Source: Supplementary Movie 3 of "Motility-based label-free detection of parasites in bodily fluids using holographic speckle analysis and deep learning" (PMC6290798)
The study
The authors build a portable lensless holographic imager that uses movement as its contrast, and test it on fluids spiked with parasites. The main test organism is Trypanosoma brucei brucei, typically about 20 µm long and 3 µm wide.

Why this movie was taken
It gives a close view of five numbered spots picked out by the motion analysis in artificial cerebrospinal fluid, spiked with cultured trypanosomes and human white blood cells. Nothing is stained. An opening overview map shows the computed motion signal (black to red to yellow to white, 0 to 0.06; scale bar 1 mm, insets 50 µm). Each spot then has its own section, with digitally refocused amplitude (left, grey scale 0 to 1) and phase (right, −1.5 to 1.5) side by side, a red dotted circle marking the spot, and the map above. Scale bar 20 µm. Recorded at about 26.6 frames per second; a frame number and clock are printed. Each clip plays three times in real time, so the clock restarts.

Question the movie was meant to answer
What is seen at each marked spot in amplitude and phase, and how does it behave over time compared with its surroundings?

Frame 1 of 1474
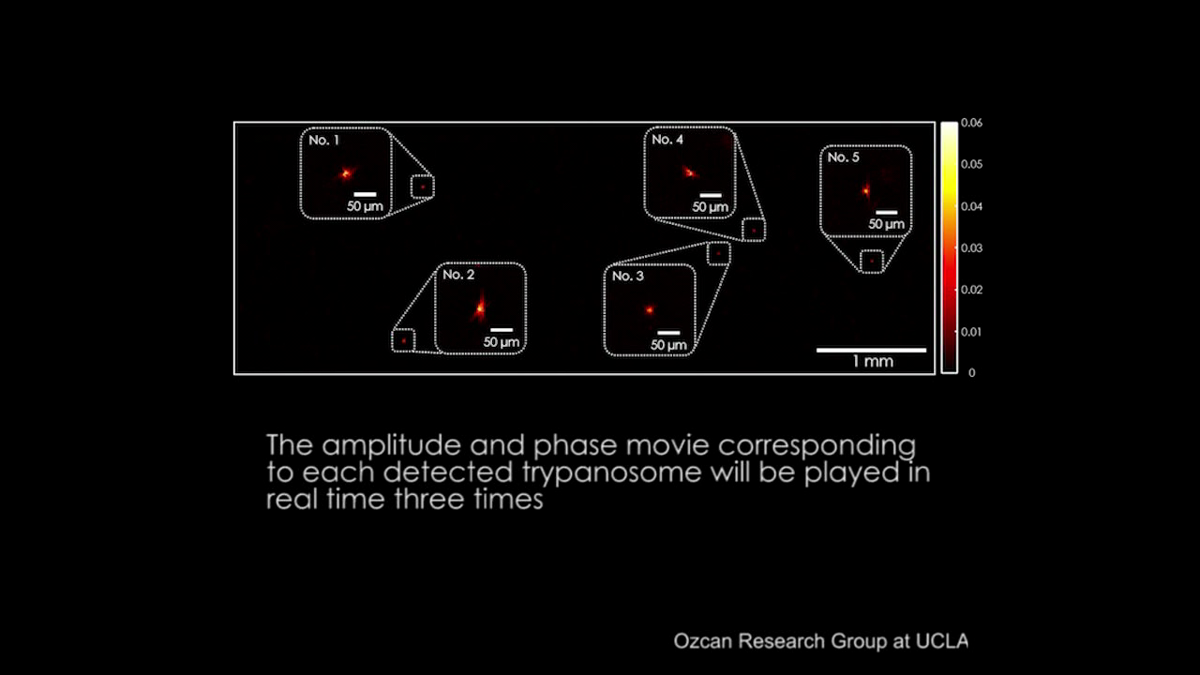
The system is a sparse suspension of live *Trypanosoma brucei brucei* and human white blood cells in artificial cerebrospinal fluid, standing in for the fluid that related human-infective trypanosomes invade in late sleeping sickness. From other work, each trypanosome is driven by a single flagellum attached along its body; dynein motors bend the axoneme in waves that usually run from tip to base, pulling the cell forward flagellar tip first and twisting the whole body. White cells are rounder, lack a flagellum and crawl slowly at most, so over seconds a beating parasite should change the light field far more than its neighbours. The experiment tests whether that ATP-powered movement marks parasites without a stain.

No cell is imaged directly yet. The map sums up movement over time, and it shows five isolated sources in an otherwise nearly silent field several millimetres wide. Each is a compact core roughly the size of one trypanosome, so each source probably wriggled largely in place rather than swimming far. No. 2 has the longest flare and No. 3 is the most compact, which may reflect different beating, orientation or depth, although diffraction could also shape the flares. Their identity as trypanosomes remains the authors' assignment until amplitude and phase reveal body shape and beating.

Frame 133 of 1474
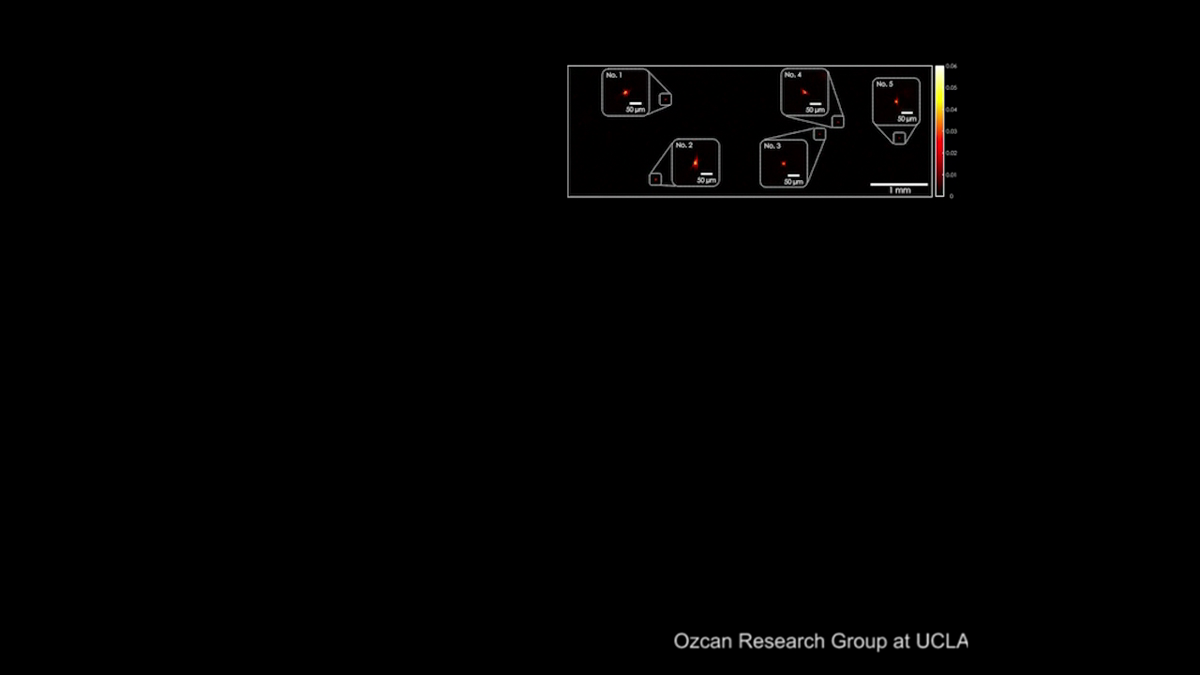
The trypanosomes and white cells show no new behaviour here. The same finished motion map is only being shrunk to make room for the close-ups, and the five sources keep their relative positions and shapes, so this interval says nothing about whether any parasite sped up, slowed or moved.

Because the map condenses a whole recording into one value per place, it cannot separate steady flagellar beating from occasional twitches, or show which way a wave travels along a cell. Its dark areas are also ambiguous: they could hold white cells too still to register or simply cell-free fluid. The coming amplitude and phase views can test this. A beating trypanosome should change its outline repeatedly within a fraction of a second, whereas a white cell should stay nearly constant apart from slow drift.

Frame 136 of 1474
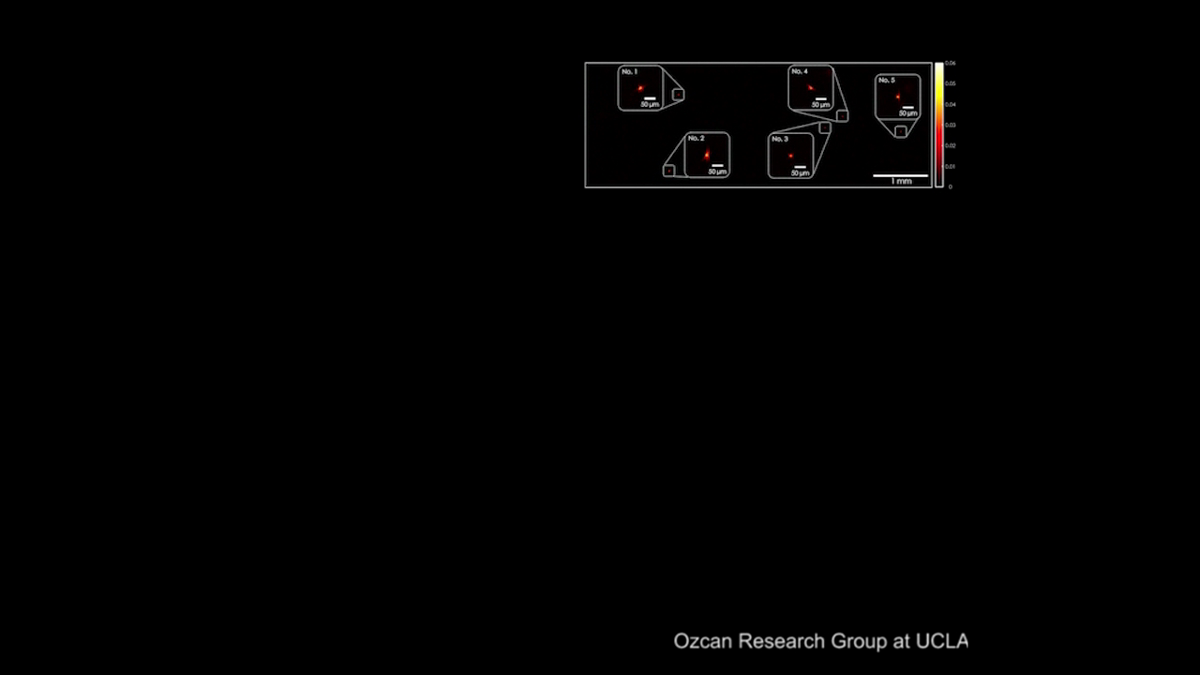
The parasites and white cells again show no new behaviour. The finished motion map is still shrinking to make room for the close-ups, and the five sources keep the same relative positions and shapes, including the longer flare at No. 2 and the compact core at No. 3. About a tenth of a second of playback passes here, which is time enough for a live trypanosome to beat its flagellum once or more, judging from other work. A map already summed over its recording cannot show those beats, so the unchanged signal does not mean that the cells were still. Whether each source is a beating parasite remains untested until the amplitude and phase views appear.

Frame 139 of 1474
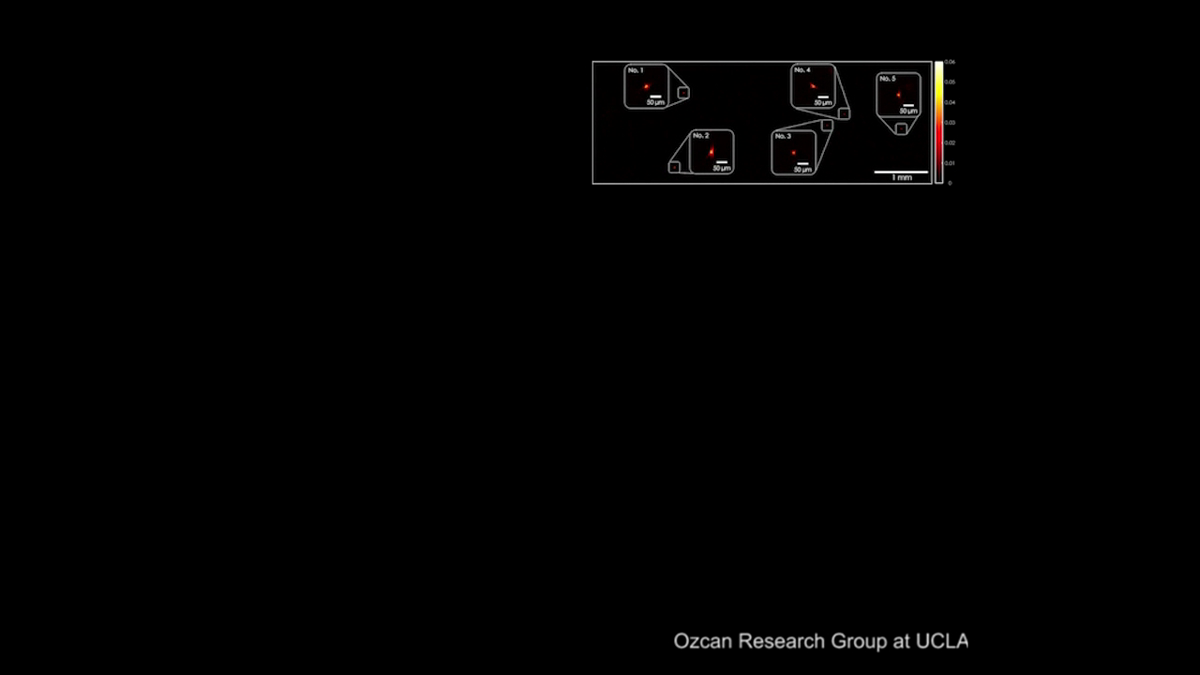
The trypanosomes and white cells again show no new behaviour. The same finished motion map is still shrinking into place, and sources No. 1 to No. 5 keep their relative positions and shapes, so this interval gives no evidence of a change in beating or swimming.

The layout does say something about how the sources relate to one another. Even the closest pair, No. 3 and No. 4, lie roughly 0.4 mm apart by the map's scale bar, about 20 trypanosome lengths. If each is a parasite, it is probably too far from the others to touch them or be stirred appreciably by their flagella, so each signal should reflect its own motor activity. In other work, trypanosomes typically swim at about 5 to 20 µm per second, so one cell would need tens of seconds to cross that gap. With no trail of motion joining the two spots, they are probably separate cells.

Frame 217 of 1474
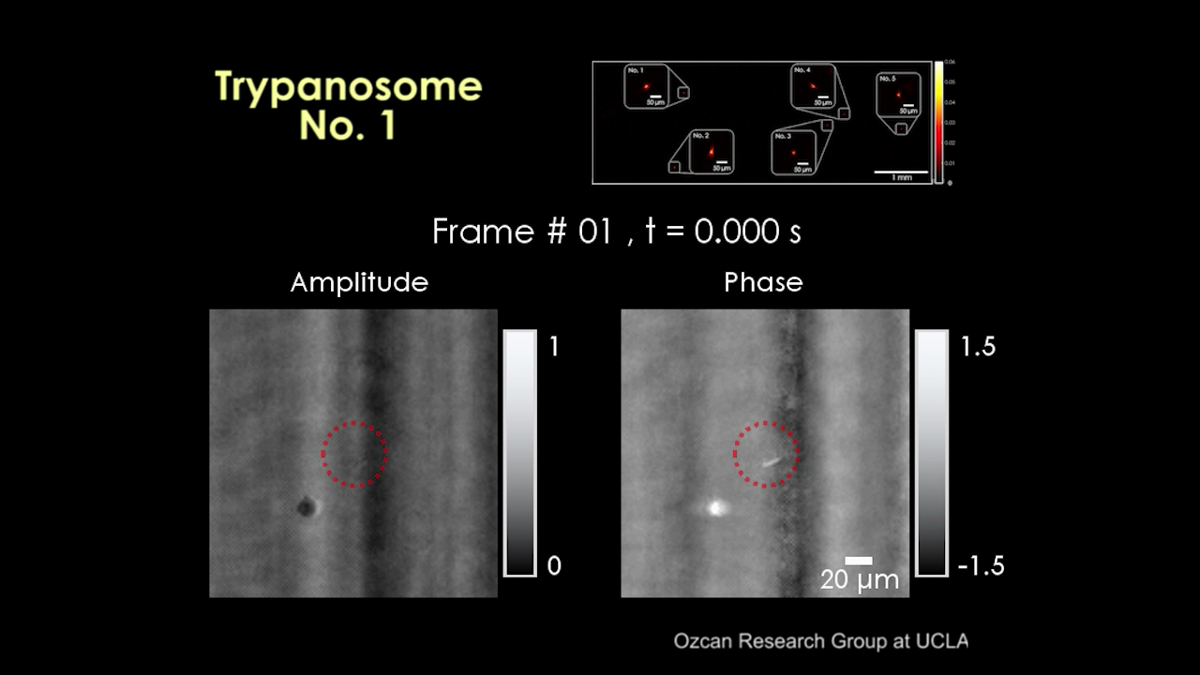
Source No. 1 now resolves into a slender cell about 15 µm long and a few micrometres wide, which fits a trypanosome seen slightly tilted or bent. This supports the authors' assignment, though a single instant cannot show beating or which end carries the free flagellar tip. The cell shows as a faint bright rod in phase yet almost vanishes in amplitude, as expected of a thin, unpigmented body: its protein-rich cytoplasm delays light slightly but removes little of it.

About 50 µm away sits a rounder body, roughly 12–15 µm across, which is strong in both views. It is probably a white blood cell, whose greater thickness and nucleus would delay and scatter more light, although debris is possible. It lies within the area covered by the No. 1 map inset but has no comparable motion signal there, so at least one dark part of the map holds an object that is simply quiet. The fainter object gave the motion signal, which points to activity rather than optical bulk.

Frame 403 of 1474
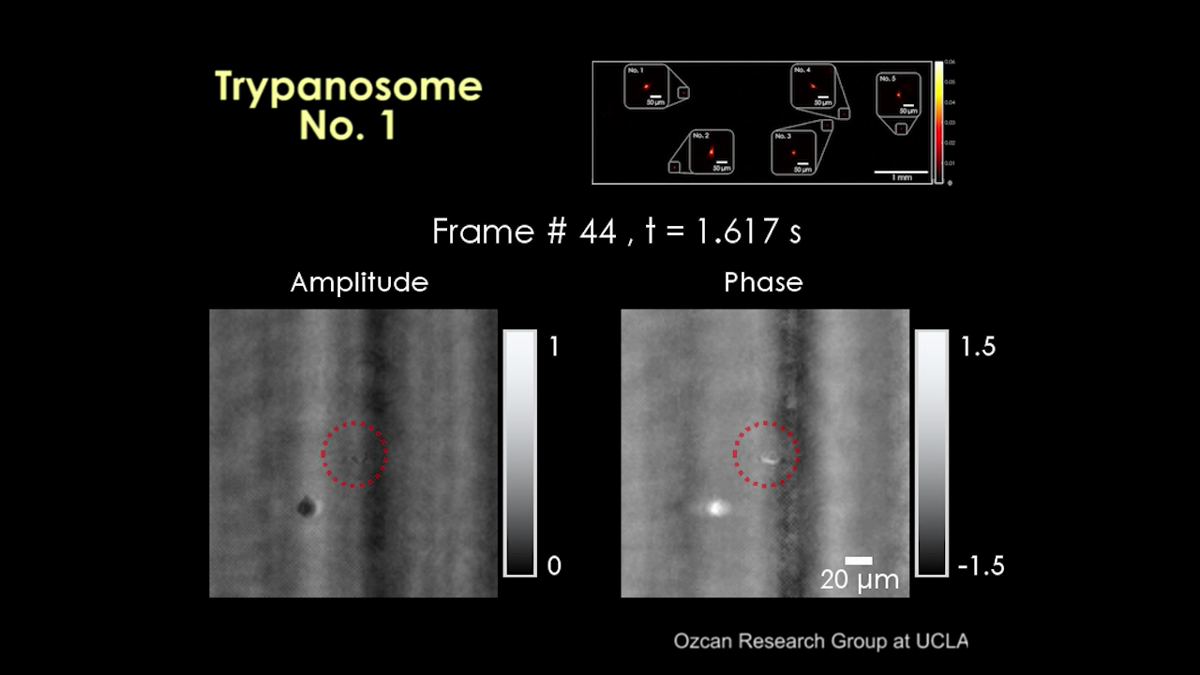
Trypanosome No. 1 is bending and turning without swimming away, which is the direct sign of activity that the single instant could not give. In clock order, across about two seconds of real time, the tilted rod comes level by 0.26 s and slopes the opposite way by 0.34 s. One end then rises into a hook at about 0.5–0.9 s, the body looks steeper near 1.0 s, flattens into a shallow curve by 1.6–1.8 s, and tilts back toward its first orientation by 2.07 s. Drift or Brownian motion would not readily flex a cell this way, so its flagellum is probably bending the attached body, with some twisting in and out of the focal plane. That could explain its changing apparent length and the faint V in amplitude.

Its centre stays within about 3 µm, whereas steady swimming at typical published speeds would carry it 10–40 µm. In other work, cultured trypanosomes in open fluid often alternate forward and reversed beats, and the reversed ones fold the flagellum into hooks and turn the cell about an axis across its body (PMC3499580). Tumbling would therefore explain both the hook and the turning, but these views cannot exclude tethering to the chamber wall. The probable white cell keeps its shape and place, so the contrast in motion is local.

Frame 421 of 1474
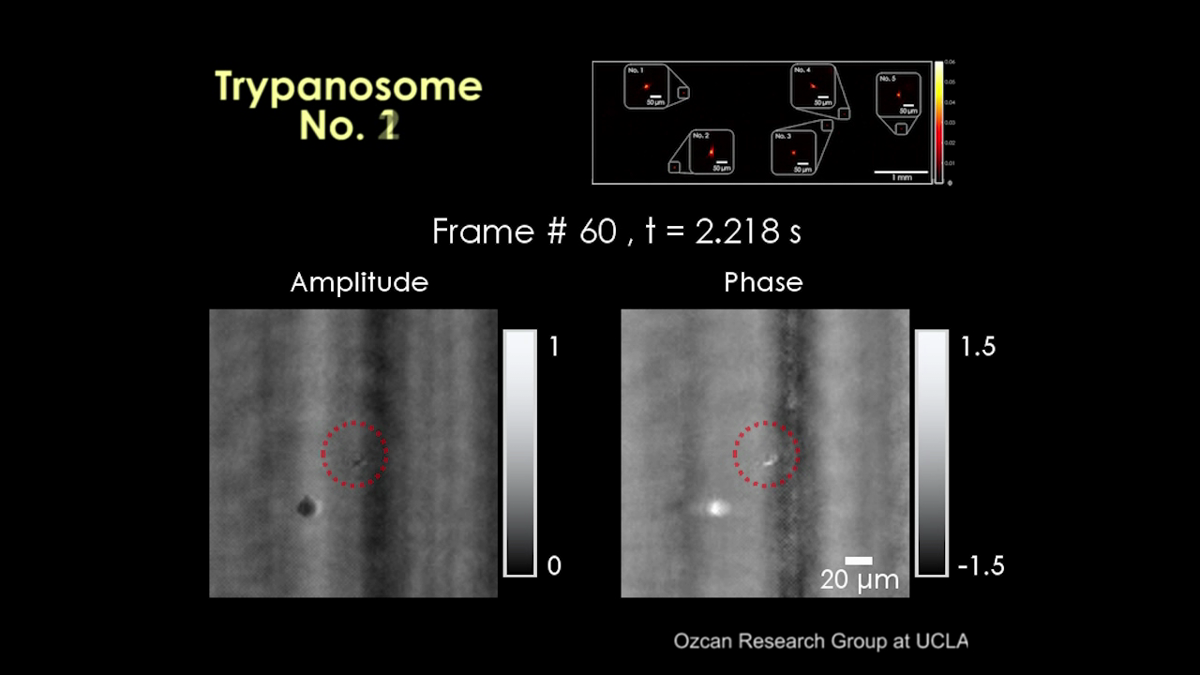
Trypanosome No. 1 is still turning on the spot. Over 0.6 s its shallowly curved body levels out by about 1.9 s, then swings through roughly 50° in total until it slopes the opposite way. By 2.22 s it looks steeper and shorter, with a kink that splits its phase signal into two segments, so it is probably bent or partly tipped out of focus.

Published beat rates are commonly around 10–20 per second, so this swing is probably the net effect of several flagellar waves, with torque turning the whole body, rather than one stroke. Its centre barely shifts, so the beating still produces no clear swimming, and tethering or tumbling both remain possible. The probable white cell holds its shape and place.

Although the title is changing to No. 2, the neighbouring cell shows that this is still No. 1. The clip is a replay, so most of this turn revisits the earlier observation and is not independent evidence.

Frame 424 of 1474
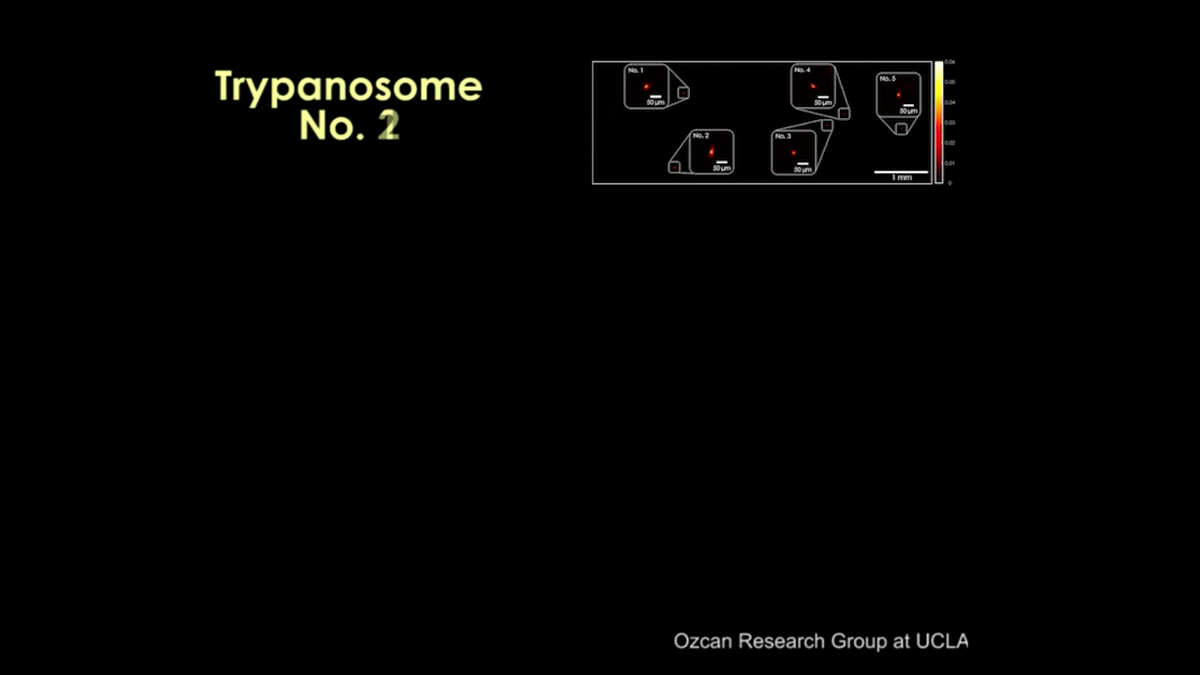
Neither trypanosome is imaged at this moment. The No. 1 views have been removed before those of No. 2 appear, so the loss of the cell and its rounder neighbour is an edit, not swimming away, detachment or death. No. 1 was still bent when last seen at 2.22 s, so nothing suggests that its flagellum had stopped.

The next source lies about 1.4 mm from No. 1 on the map. At typical published swimming speeds a trypanosome would need more than a minute to cover that, so No. 2 is almost certainly a different cell and an independent test. Its longer, stronger motion signal could mean wider bending, a sweeping free end or a short displacement, although depth and diffraction could also contribute. If beating is the cause, its body should change shape within the clip while any white cell nearby stays constant.

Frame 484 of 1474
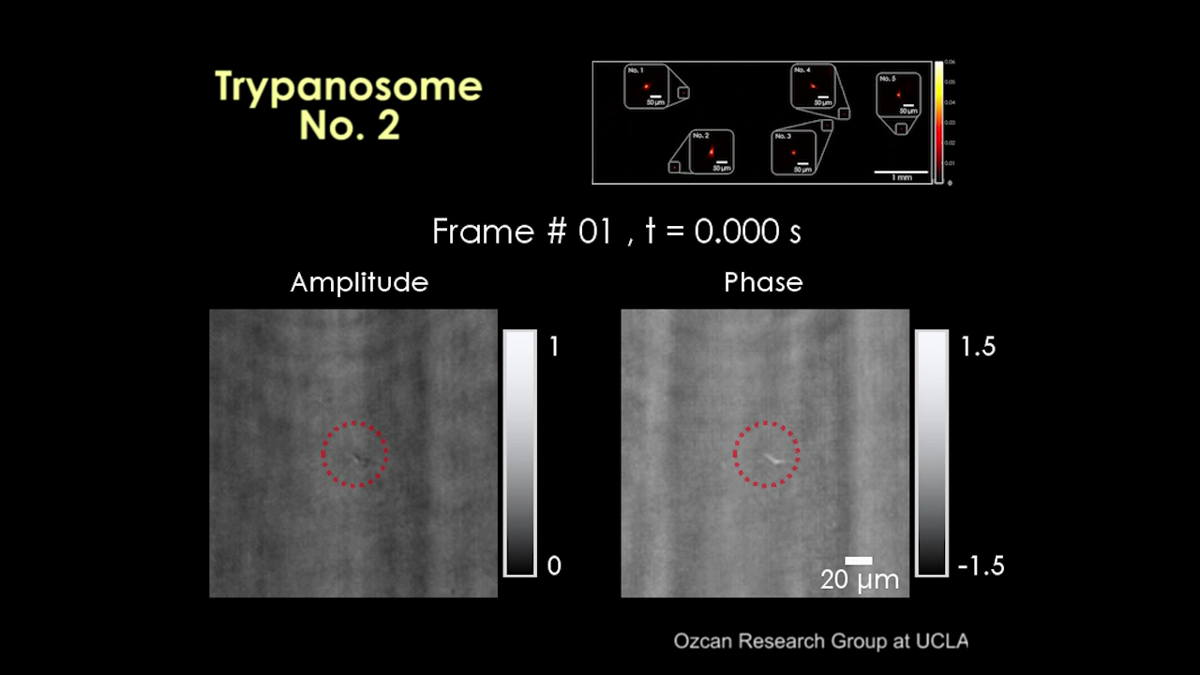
Source No. 2 also proves to be a slender, bent cell, roughly 15–18 µm long, which fits a second trypanosome caught in mid-bend. Its body makes a shallow V in phase and a faint dark trace of the same shape in amplitude, so the bend is probably real. A flagellar wave passing along the attached flagellum would flex the body this way, but one instant at 0 s cannot distinguish active bending from a fixed curve.

Phase delay is strongest near the bend and fades toward both ends. The cell may be thicker there, or part of it may be tilted along the light path, with the tapered ends delaying light less. Which end carries the flagellar tip cannot be read.

No rounder, white-cell-like body is evident within this field about 200 µm wide. This parasite therefore lacks the quiet neighbour that served as a control at No. 1, but crowding or contact with such a cell is also unlikely to explain its motion signal.

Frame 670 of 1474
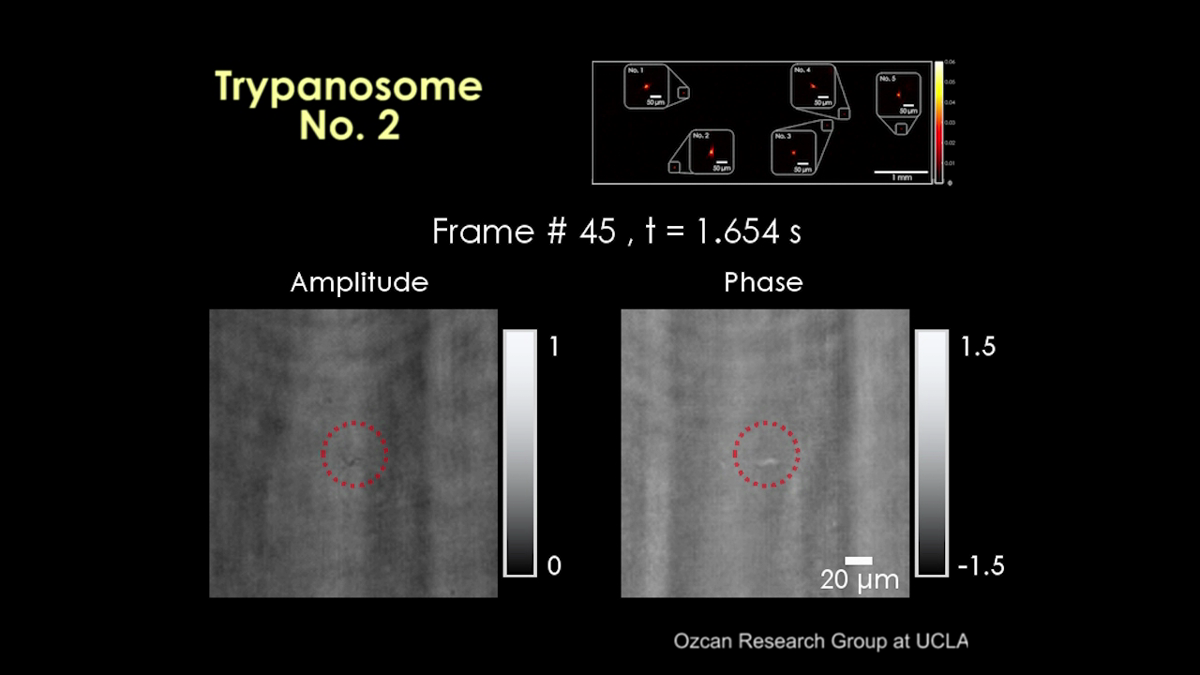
Trypanosome No. 2 is changing shape while staying almost in place, so the V seen at 0 s was not simply a fixed outline. In clock order, the V has levelled by 0.15 s and returns as a short hook at 0.34 s. The body becomes an arch bent the opposite way by 0.68 s, a nearly straight slope by 0.83 s and a V again at 0.94 s, then swings to the opposite slope by 1.17–1.20 s. It regains its first slope by 1.47 s, is a shallow curve at 1.65 s and slopes again at 1.84 s. Similar postures thus recur every few tenths of a second, and the shape changes smoothly between recorded images 0.04 s apart. That is slower than the roughly 18 beats per second published for swimming bloodstream cells, but close to the 2–3 turns per second at which their bodies roll (PMC3499580). Flagellar waves are probably flexing the body, while rolling of a curved cell about its long axis may produce much of the apparent bend reversal. The uneven dark trace in amplitude may reflect tilt or changing depth.

Its centre wanders only about 5–6 µm, without steady swimming. That weakens the idea that displacement made its long flare on the motion map, so depth or diffraction now seems likelier. The surrounding fluid shows no comparable activity.

